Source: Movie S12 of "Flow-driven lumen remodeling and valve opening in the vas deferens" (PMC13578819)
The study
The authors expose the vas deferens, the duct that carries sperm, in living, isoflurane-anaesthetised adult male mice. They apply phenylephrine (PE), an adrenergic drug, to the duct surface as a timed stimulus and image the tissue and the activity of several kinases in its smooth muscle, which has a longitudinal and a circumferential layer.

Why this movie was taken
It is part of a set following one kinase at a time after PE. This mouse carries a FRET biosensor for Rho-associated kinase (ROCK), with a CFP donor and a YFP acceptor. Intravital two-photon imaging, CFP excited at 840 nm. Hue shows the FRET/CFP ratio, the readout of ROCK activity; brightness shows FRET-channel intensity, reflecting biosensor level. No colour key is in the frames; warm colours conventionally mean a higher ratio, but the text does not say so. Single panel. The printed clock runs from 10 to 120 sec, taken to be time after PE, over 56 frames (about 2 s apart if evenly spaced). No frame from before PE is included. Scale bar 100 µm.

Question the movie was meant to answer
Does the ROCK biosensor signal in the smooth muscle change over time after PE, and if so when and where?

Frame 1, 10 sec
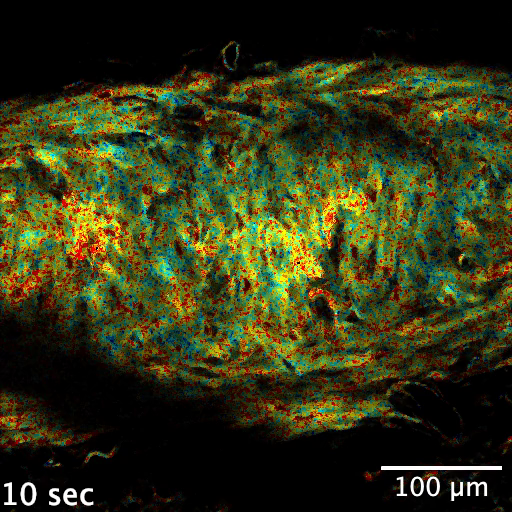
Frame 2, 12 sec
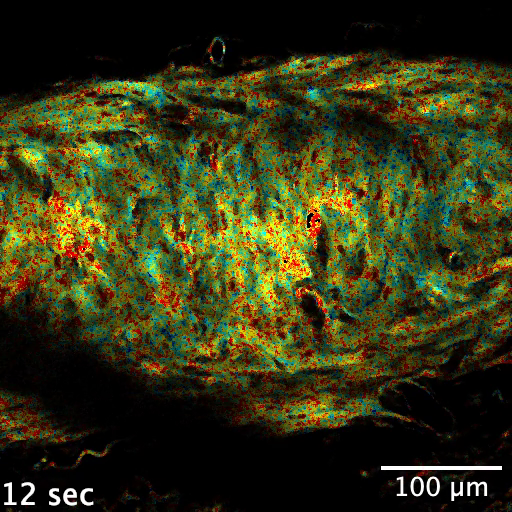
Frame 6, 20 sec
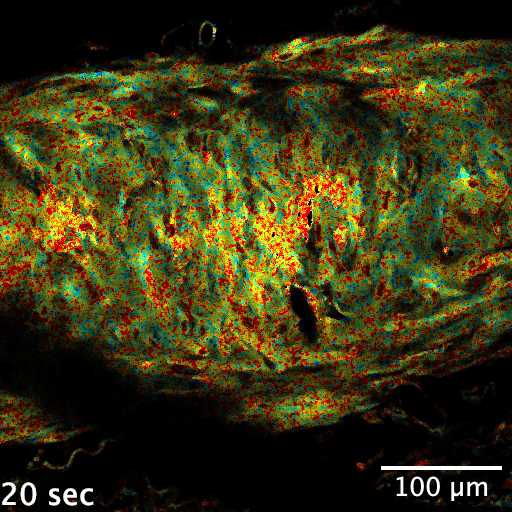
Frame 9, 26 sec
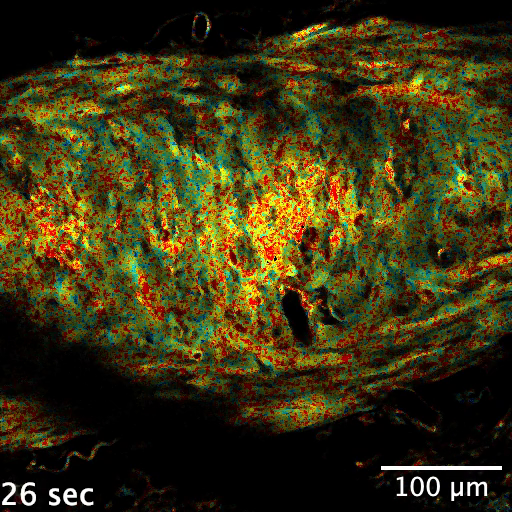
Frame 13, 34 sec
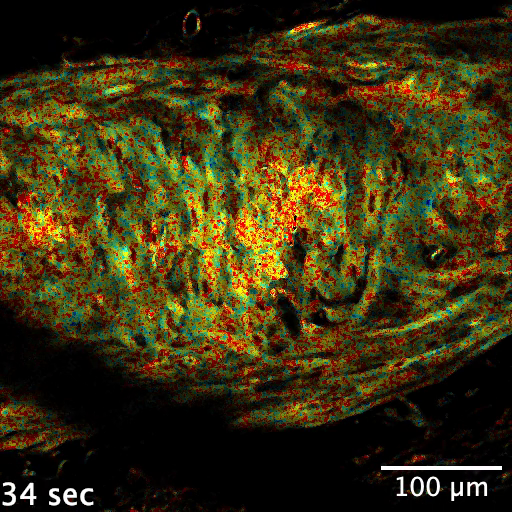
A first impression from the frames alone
ROCK readout climbs for about 80-90 s after PE, then holds a plateau with no return. Seen: high-ratio signal spreads gradually from a minority of the muscle at 10 sec (about 18% of area in the notes) to about half by 92 sec (51%), then stays near 54% to 120 sec. The 118 sec dip is small. Known: RhoA-ROCK inhibits myosin phosphatase and sustains force, and ROCK inhibitors reduce PE contractions of mouse vas deferens. Inference: a slow, sustained ROCK response suits a tonic, force-holding arm better than the trigger of a brief emission contraction. The convention that warm means higher ratio is assumed. There is no pre-PE frame or vehicle control, and companion kinase movies also warm, so donor bleaching or section change could contribute.

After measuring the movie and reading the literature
ROCK signal rises, then stays high, after phenylephrine
In one mouse given a contraction-triggering drug on its sperm duct, the colour readout of the enzyme ROCK kept climbing for about a minute and a half and had not fallen back by two minutes, a sustained rise that the source paper already reports (as reached within 60 seconds).

The tests that would decide whether this is kinase activity (vehicle, Y-27632, a dead sensor, separate CFP and FRET traces) cannot be run on a colour-coded movie, there is only one ROCK movie, and one internal control went the wrong way: a ring-like structure outside the duct also warms. That limits what follows.

After phenylephrine, the ROCK sensor in this duct wall warms over two minutes. Mean hue goes from 78 degrees at 10 s to 35 at 120 s and strongly red pixels from 15% to 49%. With motion tracked out, 127 of 127 tissue tiles warm, and bright and dim pixels alike. The rise slows with a time constant near 40 s and is about 90% complete at 86-92 s. There is no return by 120 s. The plateau is near-flat, not flat: the pooled hue still drifts, although only 24 of 127 tiles drift beyond two standard errors, and clipping at the red end flattens the late curve.

The source paper already says this: low ROCK before PE, a rise within 10 s and a sustained elevated level within 60 s in both layers, three samples, citing this movie. What differs is timing, since here only about 74% of the post-10 s rise is complete near 60 s. Figure 5 was not available, so I cannot say whether the paper's own curve shows the same; the supplement has no kinase figure.

I think mainly real ROCK signalling is the likeliest cause, about 70%. The kinase movies follow different courses, and some cells in the ERK movie stay blue, so imaging does not redden everything. Against this, besides the ring, the FRET channel barely brightens, both other sensors also warm, and the ERK longitudinal band, which the paper calls unresponsive, drifted warm in my fixed box. Some donor loss is therefore plausible.

That a slow, sustained response suits force-holding rather than triggering is the reader's inference and remains untested. The duct has settled by about 10 s in the text and by eye in Movie S1 and Fig. S1 while the sensor here keeps climbing, which fits. But the first 10 s are missing, the paper says ROCK has already risen then, and a slow sensor or slow drug entry would look identical. ROCK signalling in the sustained phase of adrenergic contraction is already described in artery.

Verdict: an accurate reading of a result the authors already report, with a minor timing difference and no sensor control.

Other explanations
(1) CFP lost faster than YFP (bleaching) or an optical-depth change: main cause about 15%, minor contributor more likely. For: the extraductal ring warms, FRET brightness nearly flat, all three movies drift warm and end at mean hue of about 35-45 deg. Against: decelerating and kinase-specific curves, persisting blue cells in the ERK movie, though that is another sensor and mouse. (2) Section change as the duct moves: main cause about 7%. For: frame-to-frame shifts of 2-10 px, largest near 60-70 s. Against: the rise continues when motion is low, hue residuals correlate only -0.17 with brightness residuals, and 127 of 127 tiles agree. (3) Colour-scale clipping exaggerates the plateau: about 50% as a contributor; it cannot create the rise, and the unclipped p75 and p90 hues also decelerate (tau 35 and 46 s). (4) Slow sensor phosphorylation or slow PE entry, not slow ROCK, sets the post-10 s time course: about 50%, not separable here. (5) PE acting on extraductal cells would explain the ring without artefact: plausible, untested.

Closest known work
PMC13578819 (opened; source and nearest): same movie, same sustained ROCK elevation; only the stated time (60 s against about 90 s here) differs, and that may be display, section or sample variation. PMC2931462 (passages opened): PE on rat tail artery gives RhoA translocation and MYPT1-Thr855 phosphorylation, discussed also for the sustained phase; artery, biochemistry, not live. PMC11548655 (passages opened): RhoKAR ROCK sensor in fibroblasts rises continuously over minutes after ionomycin, with phospho-dead control; cultured cells, different sensor. PMC11377391 (passages opened): PE enhances contractions of mouse vas deferens; reference list includes Rho protein in agonist Ca2+ sensitisation of guinea pig vas deferens (Fujita 1995, not opened); no ROCK imaging. PMC3978029 (search abstract only): Rho kinase and lymphatic contractions. Left as new: nothing beyond the small timing difference.

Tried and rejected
Duplicate frames: none. Motion or focus as source of hue steps: weak correlation with brightness (-0.17). Dim-pixel noise: rejected, rise equal in all brightness bins. CFP reconstructed from hue and brightness: depends on the unknown colour range (implied CFP x0.83 to x1.07), so it proves neither FRET nor bleaching. ERK longitudinal layer as a flat control: hue 39 -> 20 deg, brightness 0.43 -> 0.36 in a fixed box, i.e. it warmed although the paper says no further increase; partly clipped and the section moves, so inconclusive but counted against me. Debris outside the duct: 72 -> 29 deg by 100 s then back to 53 deg, pixel number 236-2033, too unstable. Contraction timing in Movie S1 by image differencing: confounded by pipette and glare; judged by eye only. Movie S11 is lumen imaging and carries no ROCK signal.

